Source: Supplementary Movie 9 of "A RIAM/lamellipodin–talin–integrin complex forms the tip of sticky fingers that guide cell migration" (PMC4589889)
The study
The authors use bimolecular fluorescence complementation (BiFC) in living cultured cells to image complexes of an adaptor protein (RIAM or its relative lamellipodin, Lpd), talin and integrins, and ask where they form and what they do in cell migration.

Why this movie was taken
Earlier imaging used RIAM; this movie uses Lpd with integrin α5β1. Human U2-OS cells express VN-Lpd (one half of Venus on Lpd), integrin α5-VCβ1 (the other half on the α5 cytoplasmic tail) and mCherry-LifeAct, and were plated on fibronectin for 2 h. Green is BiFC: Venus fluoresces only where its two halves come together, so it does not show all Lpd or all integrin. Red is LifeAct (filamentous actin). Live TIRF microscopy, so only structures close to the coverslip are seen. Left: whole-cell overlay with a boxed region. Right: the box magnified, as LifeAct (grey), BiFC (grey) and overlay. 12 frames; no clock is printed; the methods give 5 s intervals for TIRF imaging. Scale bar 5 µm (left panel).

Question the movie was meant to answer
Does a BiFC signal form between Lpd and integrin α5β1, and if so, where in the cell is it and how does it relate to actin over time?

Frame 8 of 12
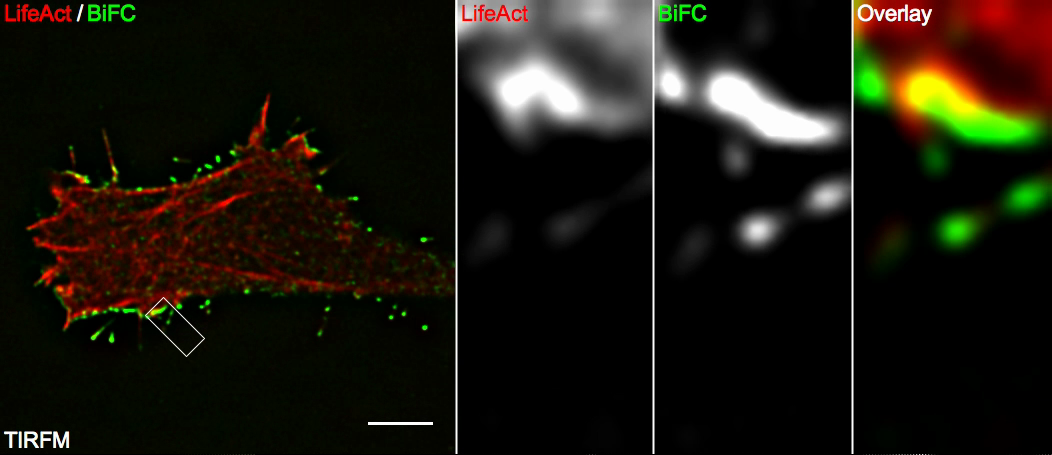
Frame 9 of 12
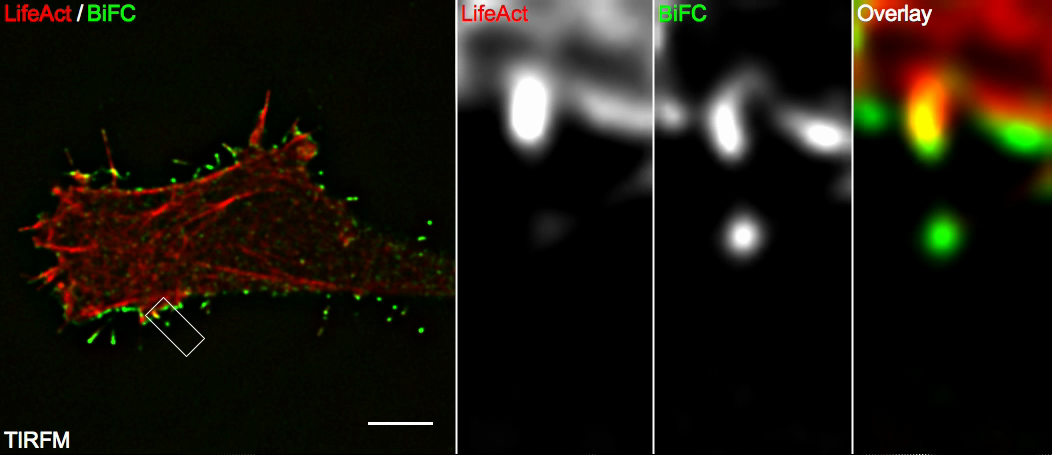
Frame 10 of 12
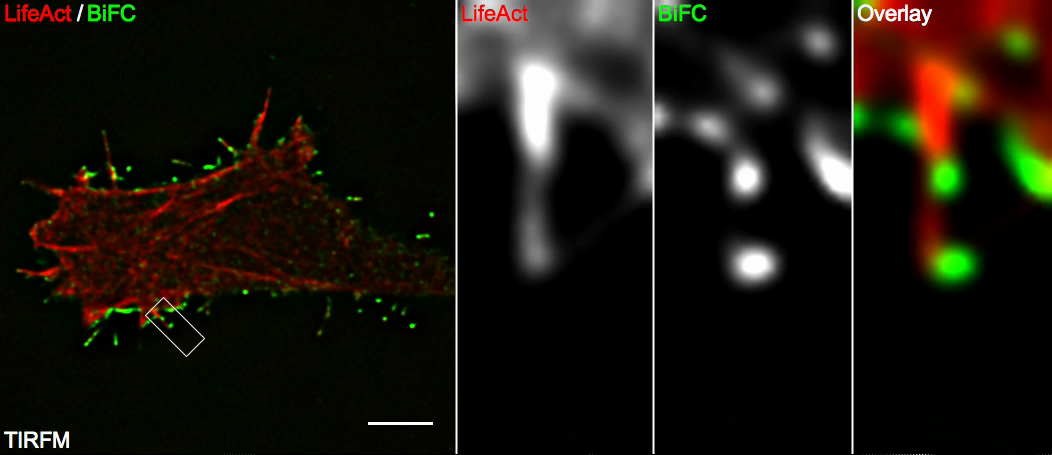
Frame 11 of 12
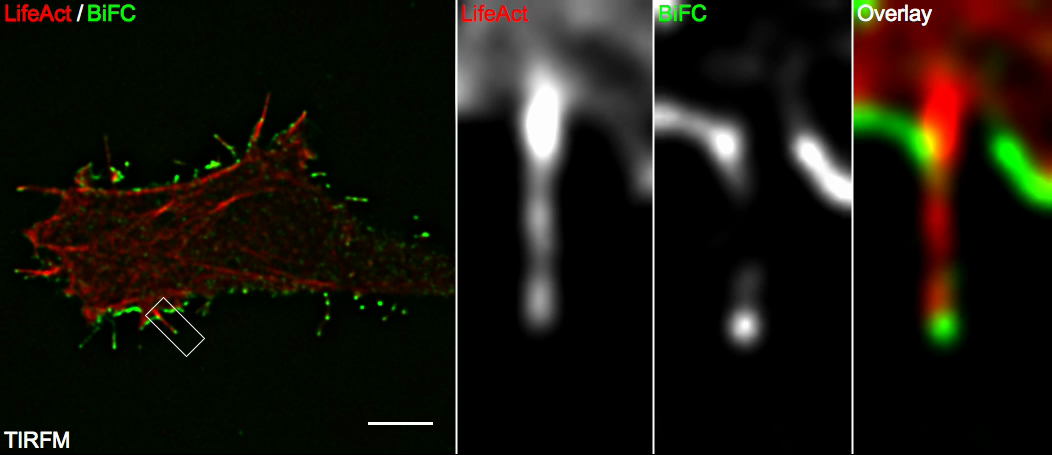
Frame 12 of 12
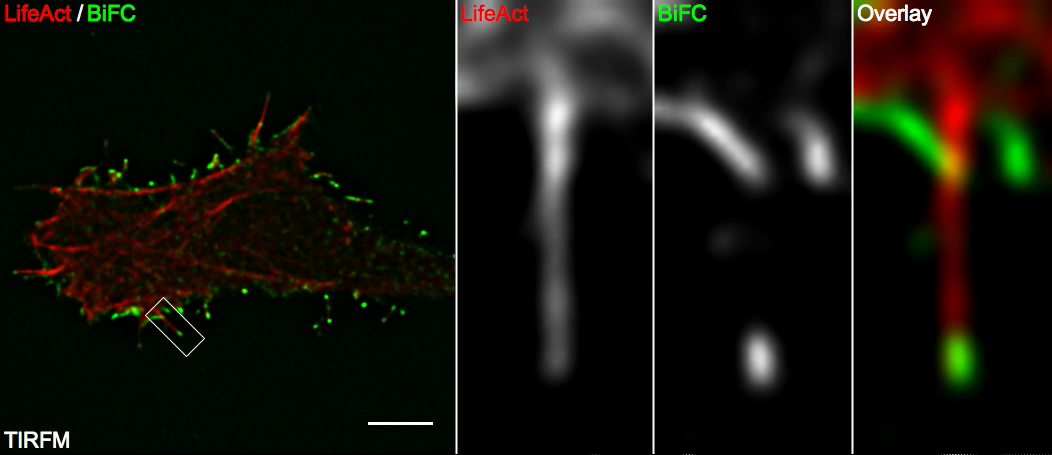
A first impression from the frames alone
A preformed Lpd–α5β1 tip complex appears to pass from one filopodium to another. Seen: the rod in frame 9 points toward an isolated BiFC tip spot across an actin-free gap. In frame 10 a thin shaft from the rod and a fainter strand from the old root converge near the spot. In frames 11–12 only the new shaft remains and the spot sits at its end. Known: filopodial bundles can merge, and Lpd/VASP tip complexes can fuse and move. Inference: a growing bundle may inherit an integrin-bearing tip instead of assembling its own, so complexes could outlive their original filopodium. A single shaft swinging between TIRF planes remains possible.

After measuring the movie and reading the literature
Integrin-marked finger tip gains a second actin root
In one event, a glowing lamellipodin–integrin spot at the end of a thin cell finger ends up at the end of a neighbouring actin shaft, which looks like two fingers joining at their tips, a known kind of event; whether the spot itself was handed over could not be tested.

What could not be tested comes first: nothing in these files shows whether molecules were handed from one finger to another. That needs a marked tip, a membrane label and faster imaging.

A filopodium is a thin cell finger with an actin core and a cluster of proteins at its end. The first reader saw a lamellipodin–integrin spot leave one finger and cap another. The sequence is in the pixels, once. In frames 7–8 the spot is at the end of a thin actin strand from the right root. In frame 9 a thick rod has started to the left, about 0.8 µm short of the spot, with no visible actin or BiFC between. In frame 10 a shaft from the rod reaches the spot, and the right strand is again traceable along its whole sampled length, 11 of 11 points. In frame 11 that strand is absent at all 11, and one shaft remains with the spot at its end. Drift and repeated frames do not explain this.

The best reading is that two protrusions joined at their tips and the thicker bundle kept the tip. In 1 of 5 other movies opened, Movie 1, a tip on a sideways root gains a second actin root and then grows outward. But there the first root stays, and a BiFC-positive strand links the second root before its actin is seen. So a single double-rooted protrusion, with actin or TIRF visibility shifting between roots, is a serious rival. Other results point the same way. In frame 9 the spot is visibly detached from both roots, and the actin front advances 1.2 µm in one step, more than twice later steps.

The claim that a bundle inherits a tip instead of building its own is weaker. The rod had a BiFC cap in frame 9, a second BiFC spot lies on its shaft in frame 10, and the distal spot is then broader and offset. The unclipped left panel shows no gain in signal at contact, which argues against a second tip being added, but the clipped inset shows a rise. Joined Venus halves can stabilise the complex, so a lasting spot says little about the natural one.

The paper does not report the event. Figure 5b shows the same cell but another box; Figure 1b prints the Movie 1 case without remark. The nearest paper I opened shows tip-located myosin X moving on to a longer filopodium after two fuse; tip-first zippering of bundles is also described. What is left as new is one sighting of an Lpd–α5β1 spot at such a junction.

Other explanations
(a) One double-rooted protrusion or membrane web, with actin or TIRF visibility switching between roots and no transfer: about 25%. For: in Movie 1 a BiFC-positive, LifeAct-negative strand already links the second root before its actin appears; here the right strand is visible in f8, mostly invisible in f9 and visible in f10, so strands do drop in and out of view; the visible actin front advances about 1.2 µm in f9–f10, against about 0.5 µm per later frame. Against: no LifeAct or BiFC in the rod–spot gap in f9, but without a membrane marker this is weak. 
(b) The rod brought its own tip and the old spot faded or was overlapped: about 10%. For: the f9 cap, the broadened and offset f10 spot, the trailing f11 spot. Against: the distance needed; the unclipped left-panel signal does not rise at contact; a separate mid-shaft spot in f10 can account for the cap. 
(c) One shaft sweeping sideways with its tip: about 4%. Two strands in one LifeAct image in f10 argue against it, unless motion during the exposure smears one shaft. 
(d) Deconvolution, splice or drift: about 1%.

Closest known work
Nearest: PMC5651867 (opened, passages). A short filopodium met and fused with a longer one and its tip-located myosin X ran on to the longer one's tip; myosin X puncta also move laterally and fuse; integrin-β accumulates at tips. Same: tip material passes to another filopodium after fusion. Differs: the tip protein followed is myosin X, and integrin did not travel with myosin X. 
PMC7296148 (opened, passages): tips of two actin bundles meet first, then the bundles merge like a zipper, citing Svitkina 2003. Same geometry, no integrin. 
PMC2910478 (opened, passages): lateral filopodia often collide, fuse and merge. 
PMC10022686 (opened, passages): myosin X recruits lamellipodin to tips; no merging in the passages. 
PMC4543927 (opened, passages): Lpd binds actin and clusters; no merging in the passages. 
Svitkina 2003 not opened (the id I tried, PMC2172658, is not in the open collection). Lpd/VASP tip-focus papers recalled from memory were not found in searches. 
Left as new: only a split-Venus Lpd–α5β1 spot seen at such a junction, once.

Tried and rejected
Repeated or spliced frames: none in the main movie. The same test found a true repeat in Movie 8 (BiFC inset frame 9 copies frame 4, correlation 0.9999, while LifeAct inset and left panel do not repeat). Drift: none. Signal budget: the inset clips in f9–f11; the left panel is unclipped but is a tiny display copy; the two disagree on f9–f10 (+28% against −3%), so no conservation claim is made. Resolving the f10 spot into two: only one maximum found, but it is broadened and clipped, so not settled. Strand test: 11 of 11 points positive in f10, 0 of 11 in f11, null line 0 in f6–f11; in f12 the null reached 28 because the line crosses near the grown shaft, so f12 is not used. Single-shaft sweep: disfavoured. Rest of the main movie scanned by eye, no other clean case. Confocal Movie 2 scanned by eye, no clear case.

